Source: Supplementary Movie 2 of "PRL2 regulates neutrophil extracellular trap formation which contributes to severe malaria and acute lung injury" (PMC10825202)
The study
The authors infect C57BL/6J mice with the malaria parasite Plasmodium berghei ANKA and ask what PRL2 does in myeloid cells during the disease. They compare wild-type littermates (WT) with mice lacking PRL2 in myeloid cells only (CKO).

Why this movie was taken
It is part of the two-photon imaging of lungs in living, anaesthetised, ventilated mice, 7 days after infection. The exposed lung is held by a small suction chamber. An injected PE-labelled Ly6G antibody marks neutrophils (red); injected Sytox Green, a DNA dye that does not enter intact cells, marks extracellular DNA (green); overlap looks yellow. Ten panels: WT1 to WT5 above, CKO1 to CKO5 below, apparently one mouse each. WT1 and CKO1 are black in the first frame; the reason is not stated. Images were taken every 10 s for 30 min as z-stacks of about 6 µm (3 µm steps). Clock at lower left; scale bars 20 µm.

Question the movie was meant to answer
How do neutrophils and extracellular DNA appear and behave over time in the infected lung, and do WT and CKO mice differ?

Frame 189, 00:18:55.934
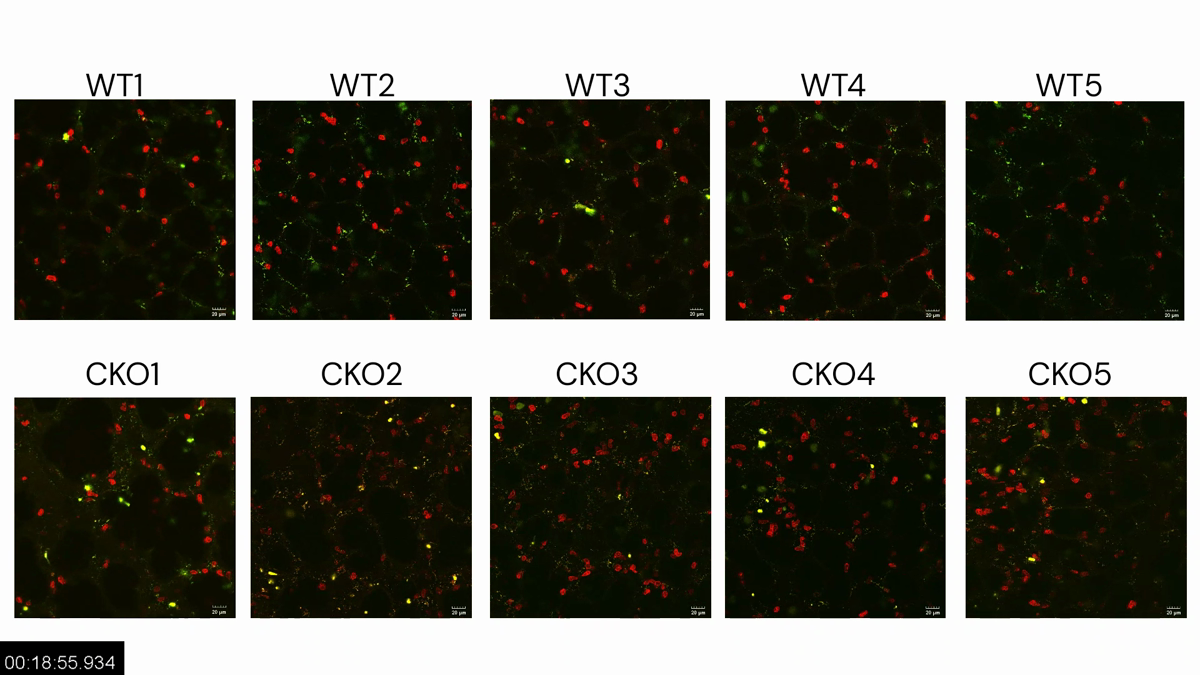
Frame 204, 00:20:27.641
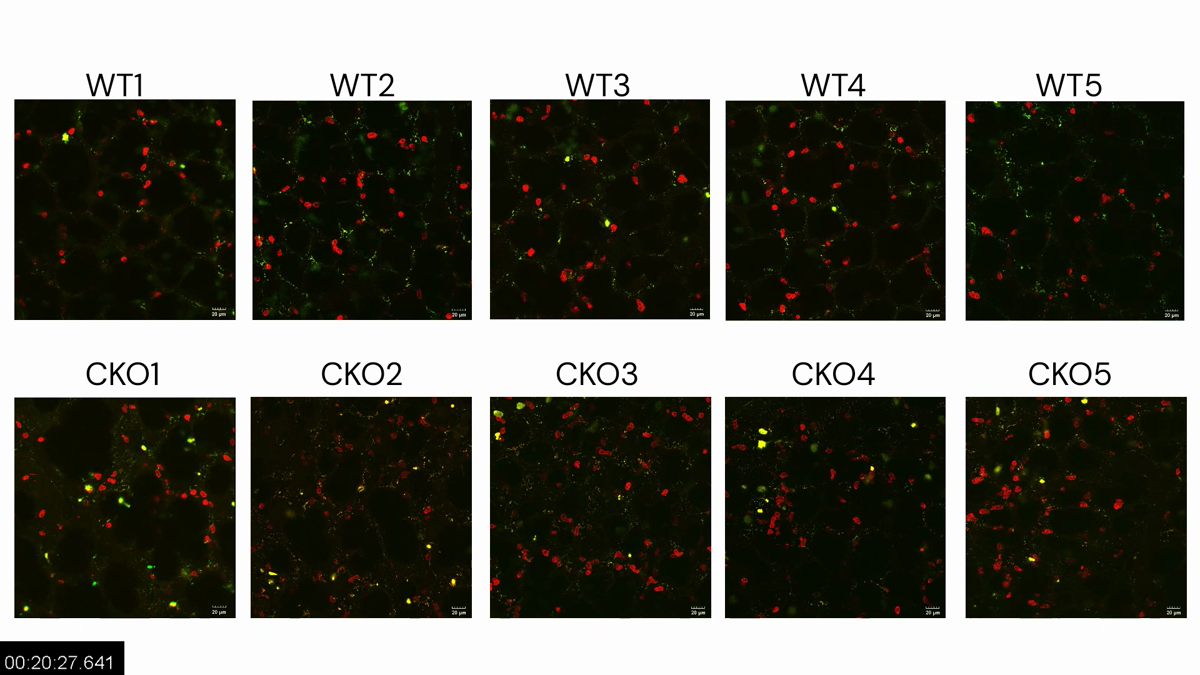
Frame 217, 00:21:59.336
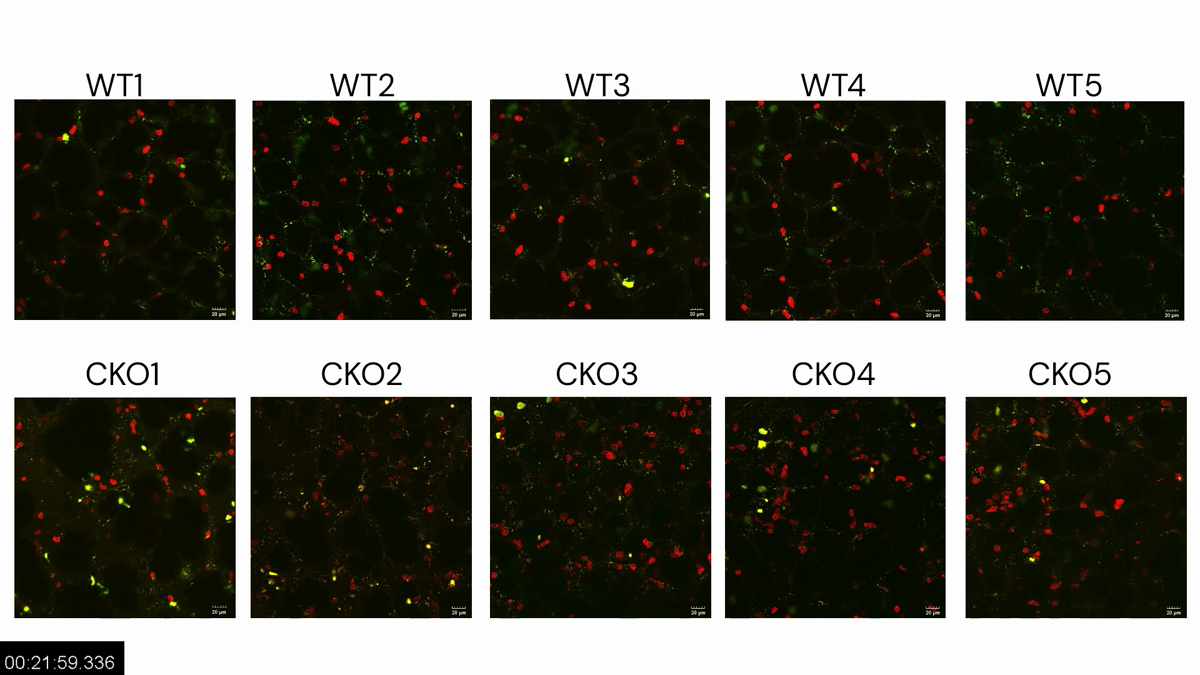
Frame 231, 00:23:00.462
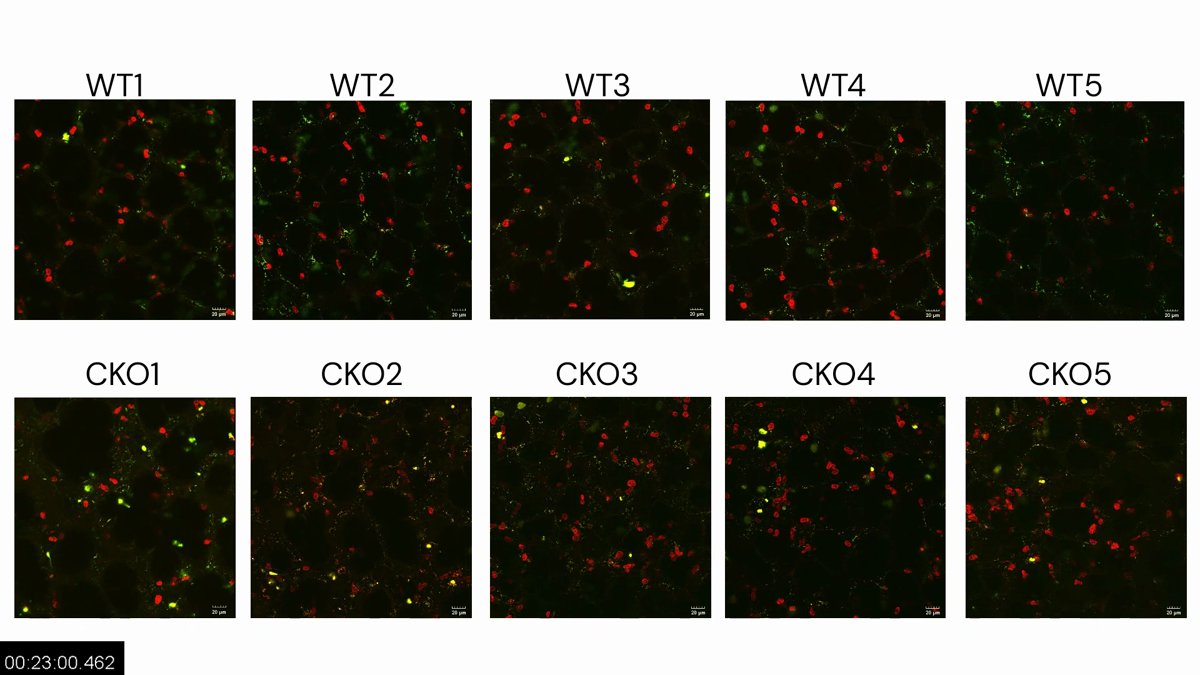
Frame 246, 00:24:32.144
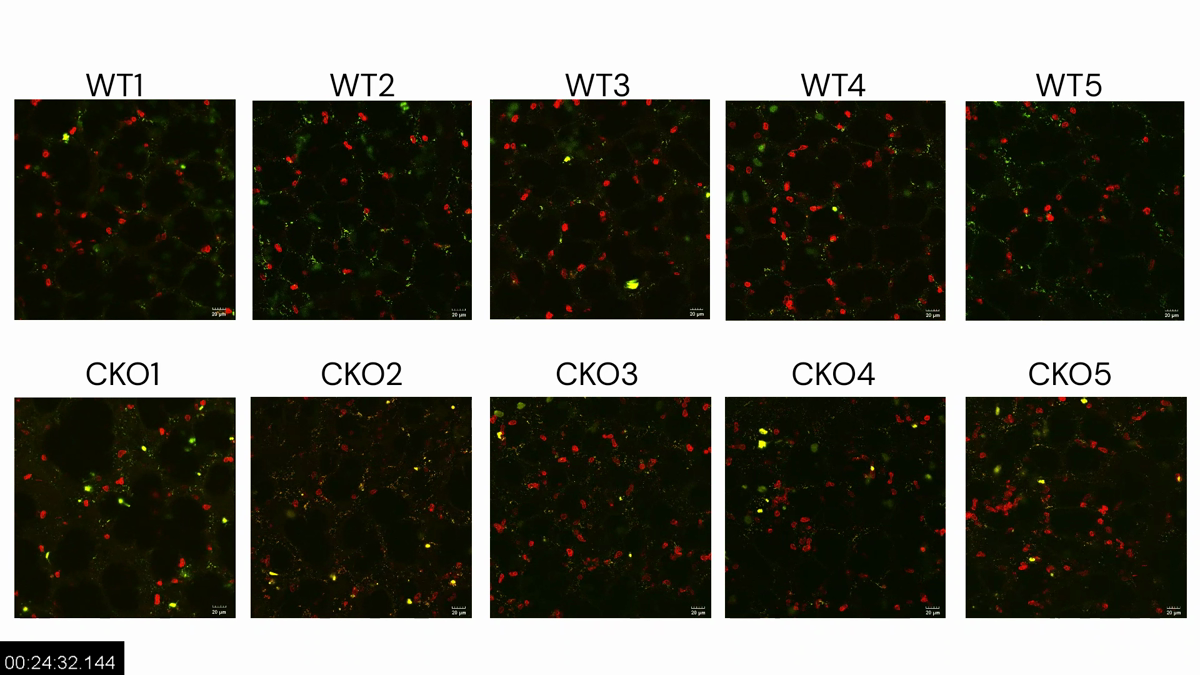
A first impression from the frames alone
A body anchored for about 20 min detaches, stretches, travels, rounds up, takes in its fragment and leaves. Seen: the body holds its place through frame 188, thins by 197 and has left its site by 204. It is drawn into strands by 206 and compacts at a new lower site by 214-217. A trailing piece is no longer separate by about 246, and the whole body is gone by 257. Established: lung capillaries are narrower than leukocytes, so passing material must deform. Inference: this is a soft DNA-bearing particle (dying neutrophil or chromatin clump) acting as a mobile plug. Recovering a compact shape after stretching suggests an elastic or cortical object more than a loose NET. Its identity and the release trigger are unexplained.

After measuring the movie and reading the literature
A stuck dye-bright body moves along lung capillaries
In one of 12 mouse lung fields, a body bright with a dead-cell DNA dye stays lodged for about 20 minutes, fades from its place as a matching body appears about 125 µm away beyond a resting neutrophil, stays there about 4 minutes, and then vanishes between two images.

Three tests that would settle this cannot be run on the published movie: separate z-slices, a plasma tracer, and a marker of what the body is. One test I could run came out partly against the reading: the signal is not conserved in view during the move.

Lung capillaries are narrower than many white cells, so large material must stop and deform. In one of 12 lung fields, wild-type mouse 3, a large Sytox-bright body appears to do so.

What is seen: for about 20 minutes the body is fixed to the tissue within about 5 µm after drift correction, while a tail doubles its length to about 40 µm. From frame 190 it thins and a dim front extends downstream. A compact body then gathers beside a neutrophil that had already stopped (frames 202-204), three pieces appear in frame 205 and one elongated mass in 207, when the neutrophil has left. It rests about 125 µm from the start. A trailing piece slides up and disappears by 243. Between frames 250 and 252 everything goes, with the tissue still in register. Total green is similar before and after, but falls to about a fifth at frames 201-202, so most of the body was then outside the thin stack.

What is inferred: one soft body moved by blood flow (about 70%). Two objects at different depths remain possible (about 15%), though the intermediate positions, similar totals and rarity of such large bodies argue against it. A crawling cell (about 10%) fits poorly with about 70 µm covered between two images. Frame blending is excluded.

What goes too far: elastic recoil is not shown, because shape may follow the lumen and the three pieces could be one body caught in three slices. Ly6G on the body is uncertain, because its hue is close to that of septal specks and the bright core is saturated. 'Plug' is unproven; my neutrophil-passage measure was inconclusive. Uptake of the fragment is probable only.

Two other fields give partial likenesses, WT1 and Movie 1 CKO, but neither repeats the sequence.

Supplementary Fig. 3 prints the positions as stills without comment on movement. The nearest paper opened shows NETs leaving a gut-venule leukocyte, changing shape and arresting downstream in septic mice; stop, elongate and resume is ordinary for lung neutrophils. What is left is a single live-lung example in malaria. If such moves are common, which one event cannot show, counts of new bodies in a fixed field would include relocations.

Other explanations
1. Two different objects moving in and out of depth: about 15% (raised after). For: 75-80% of the signal is out of view at f201-202. Against: intermediate positions, similar total before and after, no focus jump. Bodies this large are rare: in WT3 the 45-px, six-image filter finds only these two tracks, and no other field shows one leaving and another arriving (a post hoc comparison).
2. Live autofluorescent or dye-laden phagocyte: about 10%. For: Ly6G positivity is unproven. Unsaturated red/green is 0.78 before and 0.77 after release, close to septal specks (median 0.87), while neutrophils are nearly pure red; the slow tail growth resembles a cell. Against: about 70 µm between f204 and f205 is too fast for crawling, and it vanishes in one step.
3. Trapped megakaryocyte or its naked nucleus: about 5%, a subtype inside the 70%. For: 60-109 px against a median of 28 px for neutrophils (different thresholds). No marker.
4. Frame blend, splice or stage jump: under 2%.
5. For the three pieces only: one moving body caught in three z-slices, about 50%, against real stretching or splitting, about 50%. The separate trailing piece at f210-241 favours some real splitting.

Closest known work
Nearest, PMC4221155, opened in passages: in septic mice, NETs anchored to a leukocyte leave it, change from solid to cotton-like, flow down a cecal venule and arrest far away (Movie S5); NETs in lung capillaries were seen in excised lung. Same: a DNA-dye body detaches, changes shape, moves and re-arrests. What is left as new: the sequence in living lung, in malaria, as a compact body that rests twice; one event only.
PMC13419584 preprint, opened in passages: neutrophils stop, elongate and resume in lung capillaries. Same kinetics; differs in being live cells and cytoplasts, not Sytox-bright bodies.
PMC8632260, opened in passages: NET markers in lung vessels in influenza; no tracked relocation in the passages read.
PMC10906226, opened in passages: neutrophil-platelet aggregates blocking lung vessels; it cites sickle-cell microemboli and liver-to-lung NET work that I did not open.
Abstracts only: PMC4389265 (NETs anchored in liver vessels) and PMC9745136 (megakaryocytes trapped in lung capillaries).

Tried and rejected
Came out against the reading: signal conservation through transit fails at f196-204, minimum 43 against 170-245 before; the fragment's loss is not matched by an immediate gain (186 to 140, then 205); hue does not separate the body from septal specks; no full repeat in the other 11 fields. Movie 1 WT: a body stays beside a red cell and fades, no relocation.
Inconclusive: neutrophil presence along the middle path falls from 0.64 to 0.10 after release, but was 0.03-0.15 before f100, so blockage is not shown. Scan-line streaks: two candidates only.
Rejected: drift or stage jump; frame blending. Checks used wrong panel rows; their position and area numbers are not used (only the count of 200 distinct frames, repeated in the later calls' frame list).

